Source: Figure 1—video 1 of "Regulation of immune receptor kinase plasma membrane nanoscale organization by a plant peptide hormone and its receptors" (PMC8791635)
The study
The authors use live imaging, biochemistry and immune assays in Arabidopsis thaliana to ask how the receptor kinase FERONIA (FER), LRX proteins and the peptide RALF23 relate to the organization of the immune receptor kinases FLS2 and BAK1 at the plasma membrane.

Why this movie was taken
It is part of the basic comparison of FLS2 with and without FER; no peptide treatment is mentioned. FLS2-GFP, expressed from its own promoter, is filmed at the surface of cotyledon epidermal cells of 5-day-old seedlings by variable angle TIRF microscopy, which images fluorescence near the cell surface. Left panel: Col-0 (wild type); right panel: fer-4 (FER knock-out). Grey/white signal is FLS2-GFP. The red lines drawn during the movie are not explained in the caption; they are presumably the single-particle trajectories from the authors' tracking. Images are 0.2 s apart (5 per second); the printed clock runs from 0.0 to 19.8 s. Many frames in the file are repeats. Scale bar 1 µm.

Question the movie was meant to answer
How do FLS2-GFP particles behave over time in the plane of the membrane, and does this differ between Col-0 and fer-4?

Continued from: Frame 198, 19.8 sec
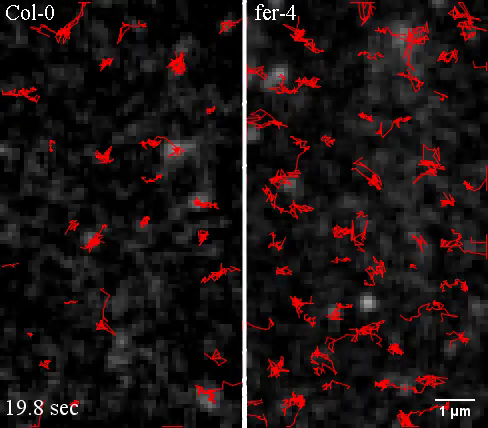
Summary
FLS2 is the plasma-membrane receptor for bacterial flagellin; from other work, peptide binding pairs it rapidly with BAK1. In this movie, without added peptide, FLS2-GFP sits mostly in small foci that behave like confined membrane domains, as expected from its slow, constrained diffusion and from the influence of the cell wall and cytoskeleton on it (PMC6601011). At 0.0 s both genotypes show discrete foci, denser in fer-4. By 1.2 s most tracks fold back over 0.1–0.2 µm. Some clusters are long-lived: one Col-0 focus stays within about 0.1 µm from 5.4 to 19.8 s. Elsewhere signal changes faster than position: a Col-0 focus appears at 2.2 s, stays fixed, and is gone at 3.2 s, while another nearly vanishes at 5.4 s, returns by 5.6 s, is lost at 9.4 s and flashes back in place at 10.4 s. In fer-4, neighbouring foci repeatedly trade brightness (5.0–6.6 s), a bar forms by 9.0 s, distinct foci become scarce by 14.2 s, and some re-form from about 15 s. A Col-0 cluster moves about 0.6 µm at 12.6–13.8 s, and a fer-4 focus drifts about 0.5 µm from 17.6 to 19.4 s. Average signal falls to about a third in both genotypes, mostly in the first 10–12 s, probably mainly through bleaching.

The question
Partly. FLS2-GFP foci are mainly confined in both genotypes, fluctuating in place with occasional longer displacements. Tracks are similarly compact at 1.2 s. By 5.0 s about two-thirds of fer-4 tracks span more than 0.5 µm, against a quarter in Col-0; by 19.8 s it is about four-fifths against half. For foci first detected in the first 5 s, the mean squared displacement over 1 s is about 0.035 µm² in fer-4 and 0.021 µm² in Col-0. Untreated patches in the study's RALF23 movies show the same direction (about three-fifths of fer-4 tracks above 0.5 µm, a quarter in Col-0). This suggests that FER helps restrain FLS2 laterally. However, the difference loses statistical support when only isolated foci or foci of similar brightness are compared, and is absent in foci that appear after 5 s. The clearest single displacements occur in both genotypes. Crowding, false links and unequal track durations could widen fer-4 tracks, and one or two patches per genotype cannot establish the difference.

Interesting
1. Membrane sites go dark and relight within about 0.2 µm (Col-0, 3.8, 5.6 and 10.4 s). Sudden appearance and loss of FLS2 clusters has been read as constitutive exo- and endocytosis (PMC5383397), but recovery within one 0.2 s step is too quick for that. Fixed domains might be reoccupied, but GFP blinking is at least as likely. Imaging a photostable label, and blinking of immobilized GFP under the same illumination, would separate them.

2. Neighbouring foci alternate in brightness, especially in fer-4 (5.0–6.6 s), sometimes within one 0.2 s step over about 0.4 µm. Receptors shuttling that fast would have to diffuse far faster than FLS2 is known to (PMC6601011), so independently fluctuating domains are likelier. I am confident of the alternation, not of exchange. Sparse photoactivation with faster imaging could show single receptors crossing, and two-colour imaging with a domain marker could show whether the domains are stable.

3. Bright FLS2 foci are denser in fer-4 at the start (about 64 against 43 in the imaged patches), but the counts converge by about 12 s as signal fades. FER loss might raise surface receptor abundance or alter clustering; confidence is low, because TIRF angle and display scaling are unknown. Focus counts across many cells at matched settings, FLS2 immunoblots and FER complementation would test this. Matching focus density between genotypes would also show whether crowding explains the wider tracks.

